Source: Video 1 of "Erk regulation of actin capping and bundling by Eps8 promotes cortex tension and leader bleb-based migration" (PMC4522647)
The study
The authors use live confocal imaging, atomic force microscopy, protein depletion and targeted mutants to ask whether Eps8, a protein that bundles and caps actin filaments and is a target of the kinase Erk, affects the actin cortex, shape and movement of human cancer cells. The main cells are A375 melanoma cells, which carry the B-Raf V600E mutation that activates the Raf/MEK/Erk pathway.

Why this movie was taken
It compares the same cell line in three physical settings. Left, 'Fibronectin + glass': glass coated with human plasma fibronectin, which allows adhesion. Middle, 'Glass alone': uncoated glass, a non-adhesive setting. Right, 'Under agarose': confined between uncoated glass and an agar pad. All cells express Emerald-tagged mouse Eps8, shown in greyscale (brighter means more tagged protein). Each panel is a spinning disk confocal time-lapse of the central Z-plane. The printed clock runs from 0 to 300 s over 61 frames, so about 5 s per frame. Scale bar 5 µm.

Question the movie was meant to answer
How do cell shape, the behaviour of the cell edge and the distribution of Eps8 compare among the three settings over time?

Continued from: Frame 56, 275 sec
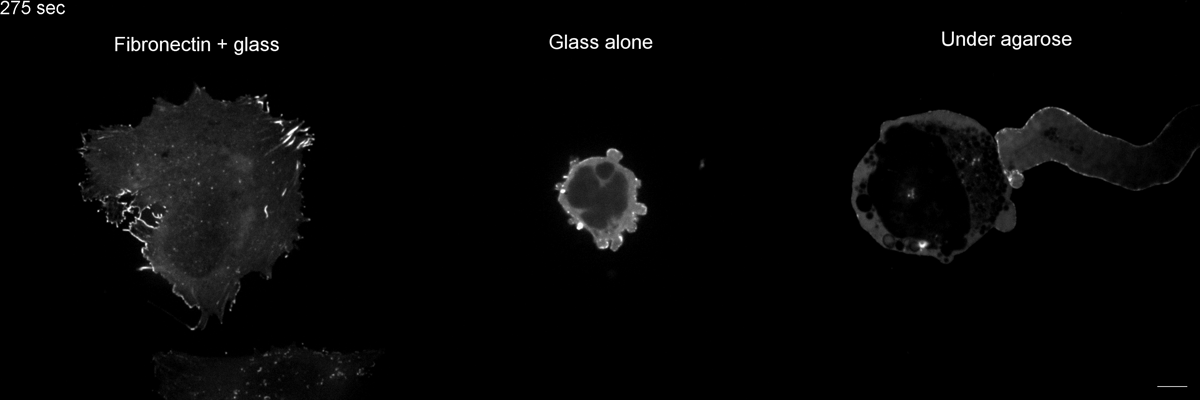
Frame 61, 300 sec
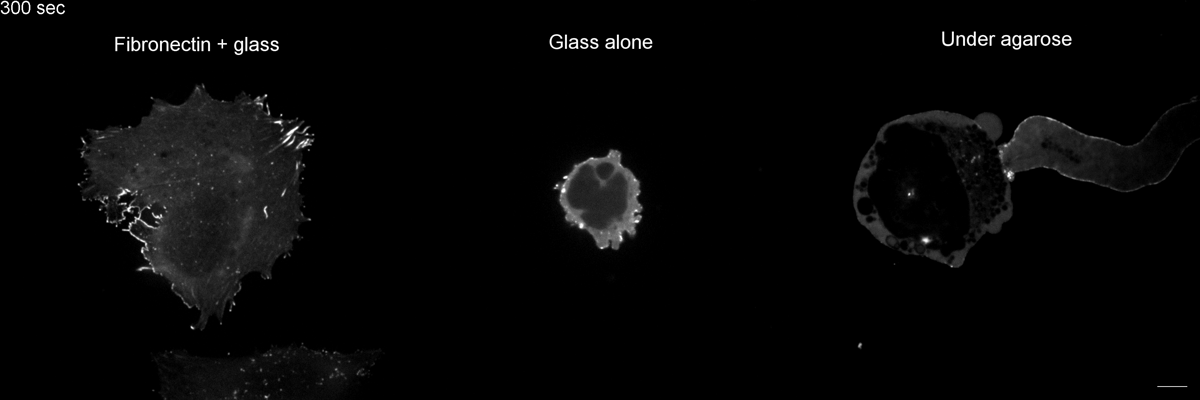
The confined cell keeps blebbing to the end, with new membrane detaching beside recovering cortex. On its underside, the small bleb enlarges by 280 s, then stops growing and sharpens into a point as Eps8 collects at its tip, as expected if new cortex is pulling it in. The bleb below the extension sinks onto a broad base, and a small smooth bulge opens at its lower edge by 300 s. Between 295 and 300 s, a round bleb also bursts out above the junction with the extension, filled with cytoplasmic Eps8 but without a rim, so local pressure can still outrun cortex assembly.

The knob at the junction loses its open centre and becomes a compact Eps8 cluster, probably collapsed cortex. The extension's wall keeps sliding into this junction at about 5 µm/min. Its Eps8-excluding bodies stay grouped and barely move, so the cortex still flows past a nearly stationary interior, although tipward flow has slowed.

On bare glass, blebs shrink and crumple without an obvious large replacement. The fibronectin cell withdraws its filopodium-like process to a stub but retains its spikes and folds, so across five minutes only the unanchored cells cycle through blebs.

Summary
A cell's edge reflects a balance between cortical tension, internal pressure and anchorage. On fibronectin, the cell stays spread for 300 s, with Eps8 in persistent spikes and folds, as expected if adhesions anchor its actin; one filopodium-like process grows, swings and withdraws. Without anchorage, pressure, probably from myosin II contraction, drives membrane off the cortex. Under agarose, blebs swell within about 5–10 s with cytoplasmic Eps8 but little rim (10, 60, 85 and 300 s). Eps8 usually lines them about 5–20 s later, as expansion slows, and they then sink over roughly 30–60 s. The bleb already Eps8-rich at 0 s crumples by 60 s, compacts by 140 s and is a small remnant by 215 s. The long extension behaves differently. Its Eps8-rimmed wall flows continuously from tip to neck, at about 10 µm/min early and 5 µm/min late, and is compacted or lost there, while dim new lobes bulge stepwise at the tip. Its area changes little, so it persists by turnover. Small bodies inside lag behind this flow or move outward against it. The round cell on bare glass cycles through smaller blebs throughout.

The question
The movie answers this clearly as a description of these cells, but partly as a general comparison. On fibronectin, the cell is spread and stable, with Eps8 in edge spikes, folds and faint body fibres (0 to 300 s). On bare glass, the cell is round, with small, repeatedly renewed blebs often rimmed by Eps8 (25–35, 100 and 215 s). Under agarose, blebs are larger, and one long extension persists with a rearward-flowing Eps8 rim; Eps8 is late on new blebs and strong on retracting ones and at the extension's neck (60–80, 140 and 275–300 s). With essentially one cell per setting, one focal plane and no actin or membrane marker, it cannot show how typical this is, or whether Eps8 causes any of it. The extension's tip leaves the field at about 250 s. The cell body shows no clear net migration.

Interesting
1. The extension's wall runs toward the neck while its interior lags or moves tipward (80–140 s), yet the cell body stays put. A tip-to-neck cortical flow is known in confined A375 cells (PMC8253594), and in zebrafish stable-bleb cells such flow continues without migration where friction is too low (PMC4328143). Too little friction could explain the stationary body here. I am confident of the flow, less so of its cause. Test: track actin, myosin II and inert particles together while varying surface friction.

2. Some blebs stop or subside with only a faint Eps8 rim (140–165, 180–215 and 260–275 s). Falling local pressure may end growth without much Eps8, or another cortex may be present. Confidence is moderate. Test: image membrane, actin, ezrin and Eps8 together, with pressure measurements.

3. The collapsed bleb leaves a compact Eps8 mass that shrinks, rounds up and lies farther inside by 300 s. Its steady loss of signal favours dismantling of bundled cortex over a stable aggregate, but internalised membrane is also possible. Confidence is low. Test: three-dimensional imaging with actin and membrane markers, photobleaching, and Eps8 tagged at its endogenous level.

